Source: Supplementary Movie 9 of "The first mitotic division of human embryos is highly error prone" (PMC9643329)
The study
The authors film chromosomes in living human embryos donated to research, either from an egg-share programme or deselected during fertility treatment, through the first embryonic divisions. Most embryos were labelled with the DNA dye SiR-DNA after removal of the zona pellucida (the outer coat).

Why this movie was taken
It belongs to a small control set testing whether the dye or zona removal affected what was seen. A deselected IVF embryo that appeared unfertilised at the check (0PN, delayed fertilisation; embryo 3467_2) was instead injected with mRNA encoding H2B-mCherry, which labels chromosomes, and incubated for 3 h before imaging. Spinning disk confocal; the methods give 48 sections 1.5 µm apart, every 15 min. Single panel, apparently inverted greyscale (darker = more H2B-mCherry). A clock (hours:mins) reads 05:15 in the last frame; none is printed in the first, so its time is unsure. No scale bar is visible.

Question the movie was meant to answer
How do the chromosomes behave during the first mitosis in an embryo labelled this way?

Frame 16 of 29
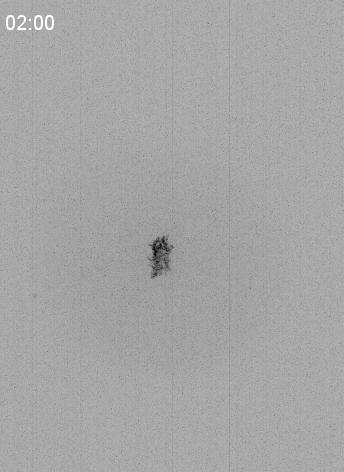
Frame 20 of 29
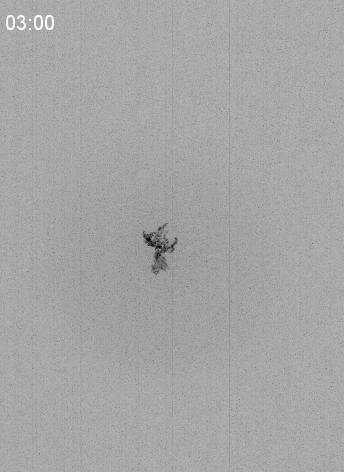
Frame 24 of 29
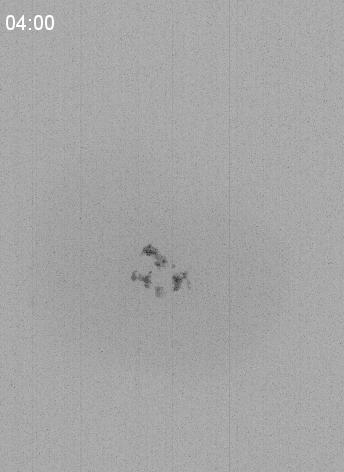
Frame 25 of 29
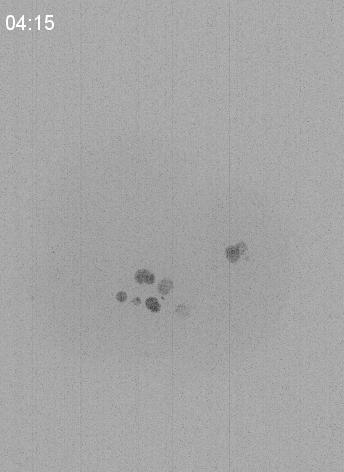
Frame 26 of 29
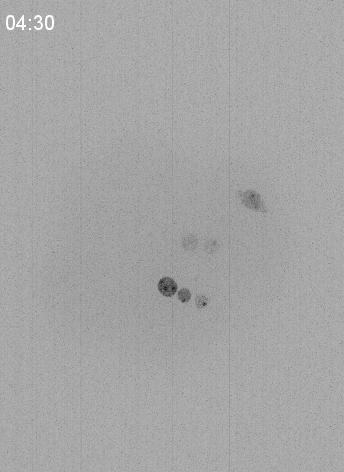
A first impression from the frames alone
A single elongated plate turns into a branched one late, after more than two hours of mitosis, and then scatters. Seen: the chromosomes stay in one elongated block from 00:30 to 02:30, loosen at one end at 02:45, form diverging branches joined by a waist at 03:00-03:15, and open into a ring at 03:45. Established: branched plates often mark multipolar spindles, and in other cells long mitotic arrest can fragment poles or fatigue sister cohesion. Inference: the extra spindle axis may be acquired late, by pole splitting during a long delay, rather than present from envelope breakdown. That would make the delay a possible cause of the scatter and not only a symptom. A multipolar spindle seen edge-on until it tilted would look similar.

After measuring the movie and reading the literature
Human zygote chromosome plate branches before multipolar division
In one human zygote the chromosomes sat for about two hours in what looked like a single block, then opened into a branched shape shortly before being pulled into more than two groups; the source paper already shows this, and the film cannot say whether the extra direction of pulling arose late or was hidden in depth.

What cannot be tested comes first: the movie is one projection with no spindle label, so neither hidden depth nor the number of poles can be checked. The claim covers one embryo.

What is seen is sound. In embryo 3467_2 the chromosomes are three-armed at envelope breakdown, then form one connected block from 00:15 to 02:30, then open at the upper end. Compared with the unbranched plate of embryo 3457 measured the same way, only 03:00 and 03:15 are clearly outside: solidity 0.56-0.59 against 0.71-0.82, width 28-29 px against 16-20. At 02:45 the evidence is marginal, and solidity was already drifting down. Waist depth does not separate branched from unbranched plates. The ring at 03:45 is multipolar anaphase, with nuclei re-forming by 04:15, not loose scatter.

Was the branch there earlier? In the image plane, probably not, although the first hour is dim and strong blurring would make branches harder to see. Along depth, unknown.

Delay as the cause is the weakest part. This embryo entered anaphase at 210-225 min, against a 135 min median. But the paper's own tables give 75-150 min for 10 of 10 multipolar deselected embryos with breakdown filmed (one two-spindle embryo, at 180, set aside), and 135 for the multipolar egg-share embryo. So multipolar division commonly happens without such a delay. Embryo 3457 was held to about 300 min with a single plate and still divided in two. None of five other movies shows late branching; one cannot be tested for its early shape, and the overlapping-spindle embryo is branched early.

The source paper reports the sequence in Fig. 3d: 'Metaphase' at 2:00, 'Multipolar metaphase' at 3:15, and a legend stating that chromosomes first aligned in a single plate. I found no late-splitting mechanism in the text read, and the authors told reviewers that chromosome shape before anaphase is a poor guide to the spindle.

The nearest outside paper, PMC11199590, filmed tubulin: multipolar human zygote spindles had three poles early, which favours a hidden early geometry, while 11 of 26 bipolar-segregating embryos lost pole focus during metaphase, which makes late opening plausible.

I put a poorly organised spindle that opened late at about 40%, a hidden early Y at about 33%, new pole splitting at about 20%, and delay as the cause at about 5%. The mechanism is untested. The observation is real, already published, and rests on one embryo; the original z-stack could settle the depth question.

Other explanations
1) Y-shaped plate present early, hidden along depth until the spindle turned (about 33%). For: one projection; early brightness and focus change; human zygote multipolar spindles filmed with tubulin formed three poles at about 15 min, unchanged until anaphase in the example described. Against: stem stays put while the upper end lengthens and widens; embryo appears steady. Spindle-only turning is not excluded.
2) New pole splitting from a truly bipolar spindle (about 20%). For: sequence in projection; time-dependent centrosome fragmentation in RPE1 cells (PMC5474744). Against: no pole seen; three-armed start; multipolarity in that study 10.3%.
3) Delay as the cause (about 5%, cuts across 1-2). For: anaphase at 210-225 min versus 135 min median. Against, newly checked: 10 of 10 multipolar deselected embryos with PNBD filmed entered anaphase at 75-150 min (prometaphase plus metaphase, Table S2; Fig. S3a), excluding one two-spindle case at 180; egg-share 3371(i) at 135 min makes 11 of 11. So delay is not needed for multipolar division. 3457 kept an unbranched plate to about 300 min and divided in two, so it is not sufficient (1 case). In this one embryo a contribution cannot be ruled out.
4) Cohesion fatigue (under 5%): grouped anaphase and nuclei follow, not the long-lived scatter of PMC3149067.
5) Display or focus artefact alone (under 5%): background steady, anaphase groups follow.

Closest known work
PMC9643329 (source, opened): same embryo, same sequence in Fig. 3d; nothing new remains in the observation beyond measurements of timing and shape.
PMC11199590 (opened), nearest outside paper: live DNA plus tubulin in human zygotes. Same: Y-shaped plate and multipolar segregation; late loss of pole focus in bipolar-segregating embryos. Differs: multipolar spindles had three poles early; phase durations did not differ between spindle types. What would be new, if shown, is late conversion to multipolar; it is not shown here.
PMC8563290 (opened by keyword): dual spindles in bovine zygotes.
PMC5474744 (opened by keyword): delay-induced centrosome fragmentation in RPE1 cells.
PMC3149067 (opened by keyword): chromosome scattering after long metaphase in cultured cells.
PMC9528162 (abstract only): multipolar bovine zygotic division.

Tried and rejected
Whole-embryo turning: not seen. Splice or repeats: none. Waist depth and maximum/median width as branch measures: rejected, the unbranched control overlaps. Block thickness as proof of early abnormality: downgraded after the control. Delay as cause: 11 of 11 timed multipolar embryos had no comparable delay; 3457 was delayed without branching. Cohesion-fatigue scatter: nuclei re-form promptly. Fixed-threshold comparison between movies replaced by a relative threshold. Projected intensity not used as DNA content. Not possible: reslicing z-stacks, pole tracking.

